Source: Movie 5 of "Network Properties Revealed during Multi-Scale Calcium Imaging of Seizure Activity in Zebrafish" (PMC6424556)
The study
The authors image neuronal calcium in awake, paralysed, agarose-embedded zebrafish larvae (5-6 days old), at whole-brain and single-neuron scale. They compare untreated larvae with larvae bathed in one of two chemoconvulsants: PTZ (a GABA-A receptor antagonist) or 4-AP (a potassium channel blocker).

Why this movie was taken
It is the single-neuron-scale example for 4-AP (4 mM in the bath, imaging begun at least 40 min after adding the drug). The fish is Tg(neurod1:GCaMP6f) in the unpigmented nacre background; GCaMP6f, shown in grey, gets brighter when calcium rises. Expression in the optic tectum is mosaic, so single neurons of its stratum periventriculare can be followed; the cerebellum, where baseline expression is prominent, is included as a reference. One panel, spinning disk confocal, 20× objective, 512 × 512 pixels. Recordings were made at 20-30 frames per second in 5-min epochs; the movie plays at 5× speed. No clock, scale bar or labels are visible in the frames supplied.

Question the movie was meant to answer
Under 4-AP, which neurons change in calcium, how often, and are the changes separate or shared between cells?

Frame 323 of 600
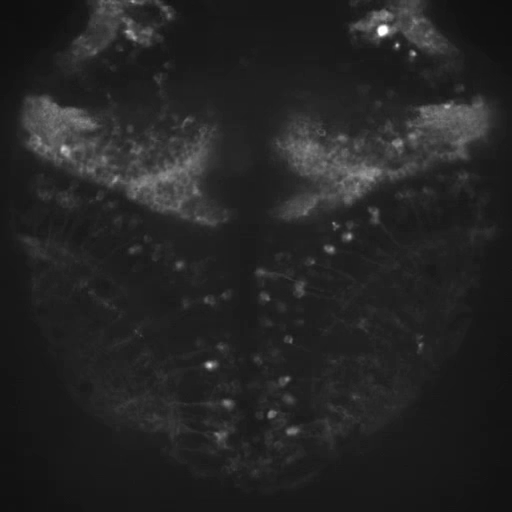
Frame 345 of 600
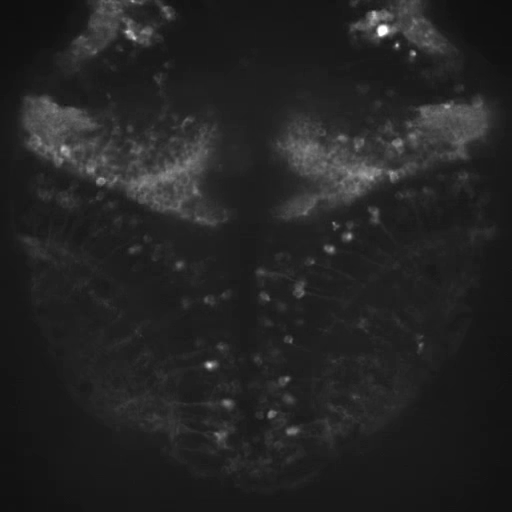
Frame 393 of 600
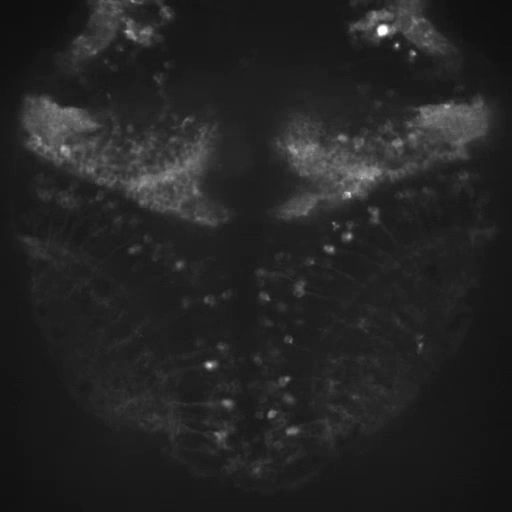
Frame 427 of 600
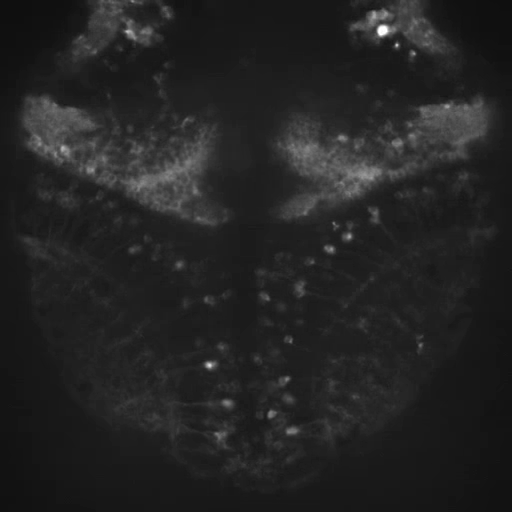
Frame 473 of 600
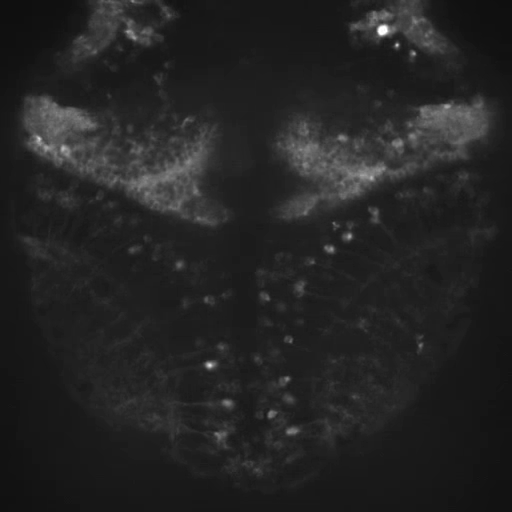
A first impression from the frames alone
Two mirror-placed marginal neurons fire together twice. Seen: one marginal soma in each wing, at nearly equal distance from the midline, is bright in frame 257 and the same two are bright again in frames 493-496. The notes place their onsets within a frame of each other near 250, and within a few frames at 487-491. Each time they lead or accompany a bilateral neuropil rise. Inference: cells at matched positions may share a bilateral input or a direct commissural link, so recruitment may be specific to particular cells and not only to a region. Two joint events could still be chance among many cells.

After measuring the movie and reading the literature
Opposite cerebellar cells join shared two-sided bursts
In one fish larva on the drug 4-AP, one cell on each side of the cerebellum lit up together twice, both times during the two largest of 14 bursts shared by the two sides, but one of them also fired once without the other, so a common regional drive is more likely than a wired left-right pair.

The tests that would settle this could not be run: more joint events, more 4-AP fish at single-cell scale, and cutting or ablation. What follows rests on one pair in one fish.

The sighting is real. One soma on the anterior margin of each cerebellar wing doubles in brightness near frame 250 and again near 488, in the same footprints each time, without drift or saturation. Half-rises are 249.1 and 249.95, then 487.9 and 490.15, left first.

A dedicated pair is not shown. The right cell fires in 3 events and the left in 2; the extra one, at frame 157, falls in a two-sided neuropil rise while the left stays flat, which the reader named as refuting the idea. In event 2 another right-margin cell matches the left more closely, and the lag within the pair changes. With the mirror axis fitted from anatomy, two other active cells lie nearer the left cell's reflection and never fire with it. Of 23 mirror pairs, 21 share no event.

The regional signal explains more, though not everything. Medial neuropil moves together on both sides (r=0.89) and the two joint events are its two largest of 14 rises. All 5 events of the two cells fall on strong rises. Yet neither fired in 11 of 14, the right cell skipped four rises larger than its solo one, and 26 other large medial events show no coupling. Left-right coincidences exceed surrogates at two of three thresholds (17 against 10.4, p=0.029; p<0.01; p=0.096).

Statistics are divided. A twice-joint pair anywhere has p=0.25 or 0.11 by swapping and 0.65, 0.09 or 0.020 by shifting. Restricted to mirror pairs it is 0.024, for a pair chosen after being seen.

Other movies: whole-brain 4-AP bursts are two-sided (r=0.96). No mirror pair repeats in 0 of 2 other single-cell movies, but both have little power. Control cerebellar neuropil also co-varies across sides.

The paper plots two-sided cerebellar bursting under 4-AP in Fig. 3C,D and analyses single cells only in the tectum (Fig. 5). Granule axons reaching both sides are known anatomy.

My reading, about 60%: shared bursts recruit a sparse, changing set of marginal cells, and these two joined both of the largest. Chance is about 27%. Cell identity and the source of the drive are untested.

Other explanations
1. Chance, about 27%. For: pairs with two or more joint events anywhere are unremarkable by event swapping (threshold 20 p=0.25, threshold 30 p=0.11) and by circular shift at thresholds 12 (p=0.65) and 20 (p=0.09). The pair was picked after being seen. Against: circular shift at threshold 30 gives p=0.020, the mirror-restricted test p=0.024, and both coincidences fall on the two biggest regional bursts.
2. Cell-specific mirror pairing (matched afferent or direct commissural link), about 11%. For: 1 of 270 cross-side pairs at threshold 20 had two joint events, and no same-side pair did. At threshold 30, 2 of 12 near-mirror pairs were joint against 2 of 66 others, both from L. At threshold 20 near-mirror pairs exceed those 30-120 px off (9.1% against 2.7-3.7%). Against: R1 fired alone in 1 of its 3 events, during a two-sided rise; lag varies 0.85 to 2.2 frames; R2 fits L better in event 2. The mirror error is 5 px with an offset guessed by eye but 12 px with an axis fitted from anatomy, where two nearer cells (5 and 6 px) never fire with L. 21 of 23 mirror pairs have no joint event; overall 3 against 1.04 expected, p=0.074, two of the three from this pair.
3. Artefact, about 2%. Against: fixed somatic footprints, no drift or saturation.

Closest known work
Nearest: PMC6424556 (source, opened): same drug, line and movie; two-sided cerebellar synchrony at region level in Fig. 3C,D. Left as new: only that two single marginal cells joined the two largest bursts, n=1 pair, 2 events.
PMC4599943 (opened): rostromedial (Va/CCe) granule cells send T-shaped axons bilaterally. Anatomy, no activity.
PMC6491863 (opened): granule axons extend to both sides irrespective of soma position; labelled precerebellar cells equal on both sides, attributed to axonal uptake. Anatomy.
PMC5701187 (opened): granule-cell imaging in optokinetic behaviour; correlation strongest for nearby cells. No drug, no mirror-pair test in the passages read.
PMC5529444 (opened): 4-AP activates larval tectal and cerebellar regions. Region level.
None of the passages read reports mirror-placed cerebellar cells firing together. My searches reach open titles and abstracts only.

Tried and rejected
Drift, saturation, duplicated frames: rejected. A general mirror rule: not supported. Joint rates by mirror distance at threshold 20 were 9.1% (under 15 px), 9.8% (15-30), 3.7% (30-60), 2.7% (60-120) and 8.3% (beyond 120); at threshold 12 there was no gradient (5-6% throughout); at threshold 30 the near-mirror excess came only from L (vertical offset guessed). With the fitted axis: 8.7% mirror against 5.3% non-mirror at threshold 20, 11.1% against 4.3% at 30, p=0.07 and 0.09 by swapping. The cells as triggers: not supported as a pair (R1 is late in event 2), though L is about 1 frame ahead in event 1. Control movie as a negative: inconclusive. Frame interval: not determined.

